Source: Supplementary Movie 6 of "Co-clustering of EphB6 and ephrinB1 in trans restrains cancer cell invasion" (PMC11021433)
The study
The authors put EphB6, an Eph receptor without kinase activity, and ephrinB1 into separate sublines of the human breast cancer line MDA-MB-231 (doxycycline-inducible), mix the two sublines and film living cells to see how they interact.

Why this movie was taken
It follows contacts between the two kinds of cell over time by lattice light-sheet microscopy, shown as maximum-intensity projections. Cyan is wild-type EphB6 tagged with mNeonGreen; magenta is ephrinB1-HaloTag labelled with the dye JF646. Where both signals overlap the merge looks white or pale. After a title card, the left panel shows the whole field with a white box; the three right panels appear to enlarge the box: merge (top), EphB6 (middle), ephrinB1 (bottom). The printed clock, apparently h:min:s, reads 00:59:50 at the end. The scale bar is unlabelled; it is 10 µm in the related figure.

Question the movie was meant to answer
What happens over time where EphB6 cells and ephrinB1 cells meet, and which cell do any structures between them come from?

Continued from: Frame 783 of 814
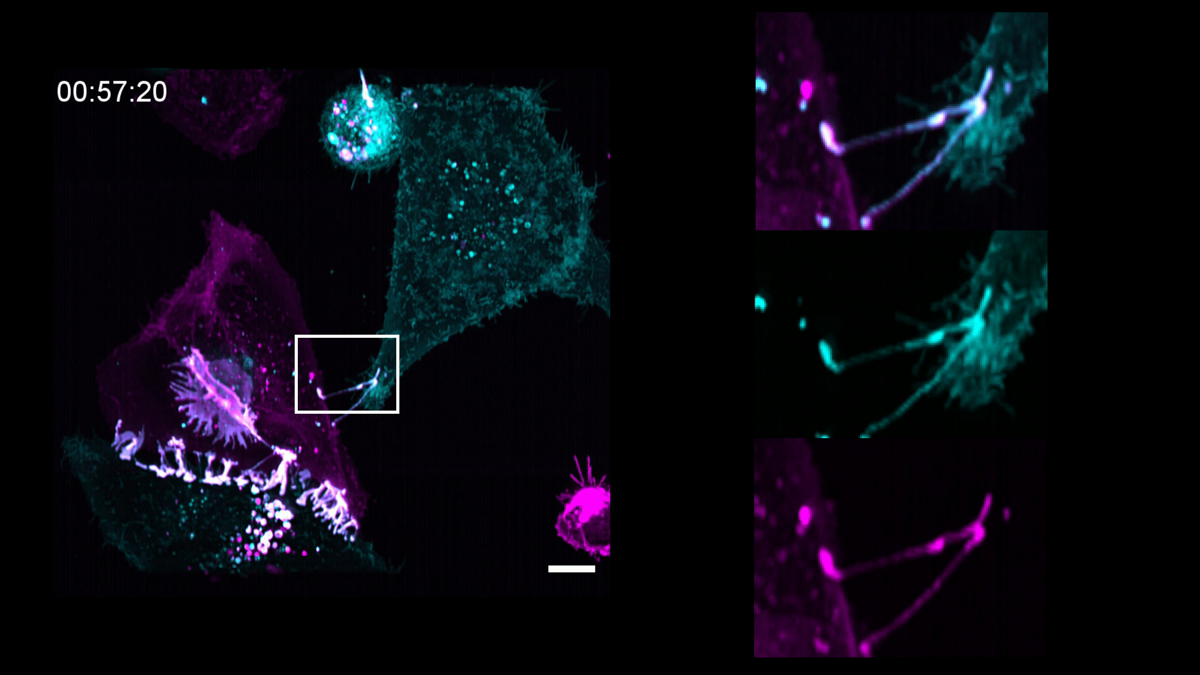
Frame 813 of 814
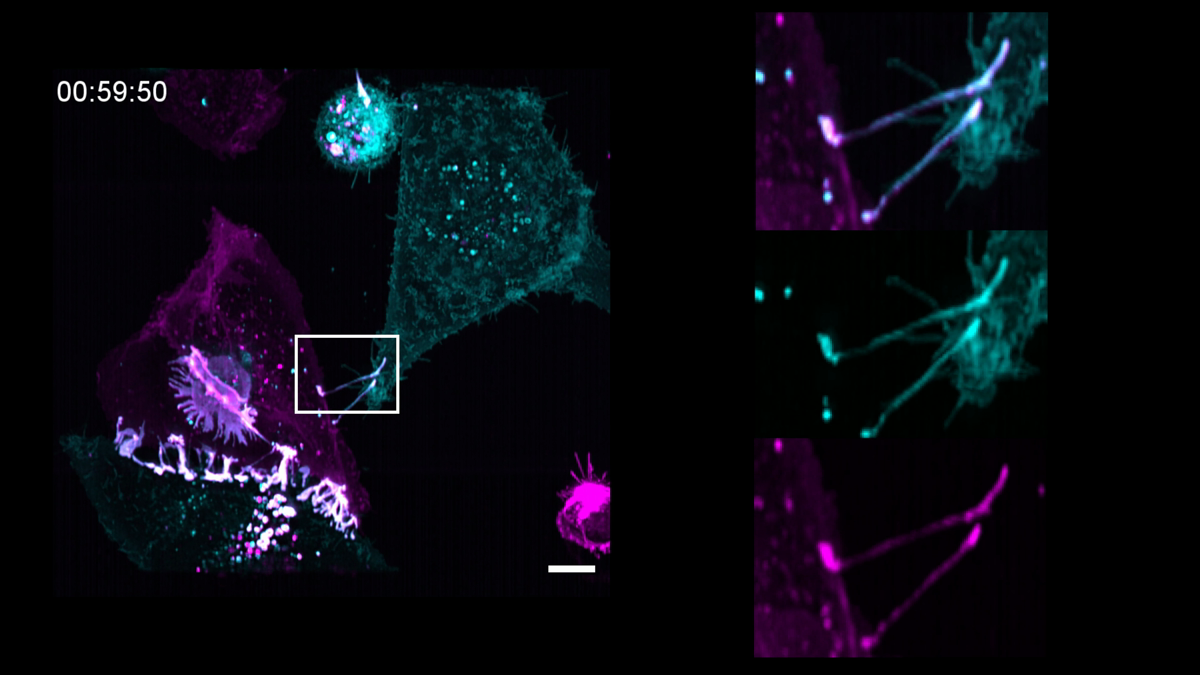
The EphB6 cell ends the hour with two separate tubules still spanning the gap. Their roots part by about 57:40 and stay distinct, so they had touched or overlapped without lasting fusion. The first tubule's inward-moving bead merges into its root by about 58:13, returning complexes toward their source. In the second, a small swelling seems to drift outward from mid-shaft at roughly 2 µm/min while its root compacts, then lengthens into the shaft. Complexes or membrane therefore probably move both ways, though a travelling kink could mimic the outward drift.

Both caps persist without visible scission; the first still overlaps the ephrinB1 cell's outline, and the second stays by its edge. The double-positive punctum inside that cell's outline persists, joined by a fainter neighbour, and since it came from deeper in the cell it gives no evidence of uptake from these tubules. On the other side, the double-positive punctum that appeared beside the first root still lies separately behind it, over the EphB6 cell, as expected for a pinched-off or internalized fragment.

Overall, this young contact supports one sequence: ephrinB1 protrusions touch first, co-clusters form on the EphB6 tip, and EphB6 membrane then grows back along them. What drives that growth, actin pushing or tether pulling, is not resolved here.

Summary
EphB6 and ephrinB1 bind where the two kinds of cell touch, and the bound proteins gather into co-clusters that organise membrane. Within about two to three minutes, ephrinB1 from a thin protrusion concentrates on an EphB6 cell's tip together with EphB6, which is already about twice as dense there as around it. EphrinB1 then keeps loading, roughly threefold between 5 and 13 minutes, and the cluster stretches and recompacts until 21:56. The EphB6 cell then extends a tubule along the ephrinB1 protrusion, which reaches the ephrinB1 cell's edge by about 25:55 and persists at roughly 10 µm. A second co-cluster, first seen around 22:26, yields a second tubule by 46:00, which crosses by 49:29. Both remain at 59:50, while complexes move along them; the first tubule's cap grows to overlap the ephrinB1 cell's outline by 1.5 to 2 µm. Neither cell collapses or withdraws. At the older border, double-positive tubules keep remodelling throughout, and a double-positive bar over the ephrinB1 cell sprouts many fingers from about 20 minutes. Binding probably holds the membranes together while actin growth or tether tension extends the EphB6 side. How a kinase-dead receptor is linked to this outgrowth is not shown.

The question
At the young contact, ephrinB1 protrusions touch, co-clusters form on the EphB6 tip, and tubules follow. EphB6 is continuous from its cell into both shafts, so the EphB6 cell supplies their membrane. EphrinB1 in the shafts probably belongs to the protrusions they follow; whether EphB6 membrane runs beside the protrusion or wraps it is not resolved, but the authors' tomograms (Supplementary Movie 8), described as showing double-membrane tubules with cytoskeleton-like filaments outside them, caution against assuming an ordinary actin-cored filopodium. The movie answers clearly for these two tubules: frames 93–253 show co-clustering, 357–411 the first outgrowth, and 591–715 the second. It answers only partly in general, because both arise from one EphB6 cell and the older tubules were present when filming began. EphB6 filopodia also met the first protrusion, and a second early touch left no cluster, so which side started the contact and what makes it last are less certain.

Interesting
1. Double-positive beads and fronts repeatedly move toward the ephrinB1 cell at about 2 to 2.7 µm/min (28–52 min), close to the tubule's own growth rate, and one clear bead moves back at a similar speed (56–58 min). Tubules may carry complexes both ways. I am fairly sure of the movement but not its cause. Photoactivating EphB6 at the base, with an actin reporter and acute actin inhibition, would separate transport from membrane pearling. A double-positive punctum that appears beside the first root at 44:02 and stays separate could be an internalized fragment; an acid wash or surface label would test this.

2. EphB6-only filopodia often shorten within minutes, while double-positive tubules last (46–52 min). Bound ephrinB1 may stabilise protrusions. I am moderately sure, as few were followed. Binding-deficient EphB6 or ephrinB1, with lifetimes measured, would test this.

3. The double-positive bar over the ephrinB1 cell has at most two thin projections until about 14 minutes, apart from its strands to the border, about eight by 22 minutes and more than a dozen by 34 minutes; the fringe persists to 59:50. It could be an EphB6-cell extension or fragment making many tubules at once. The fringing is clear; its source is not, in a projection. Three-dimensional views and a separate membrane label for each subline would identify it.

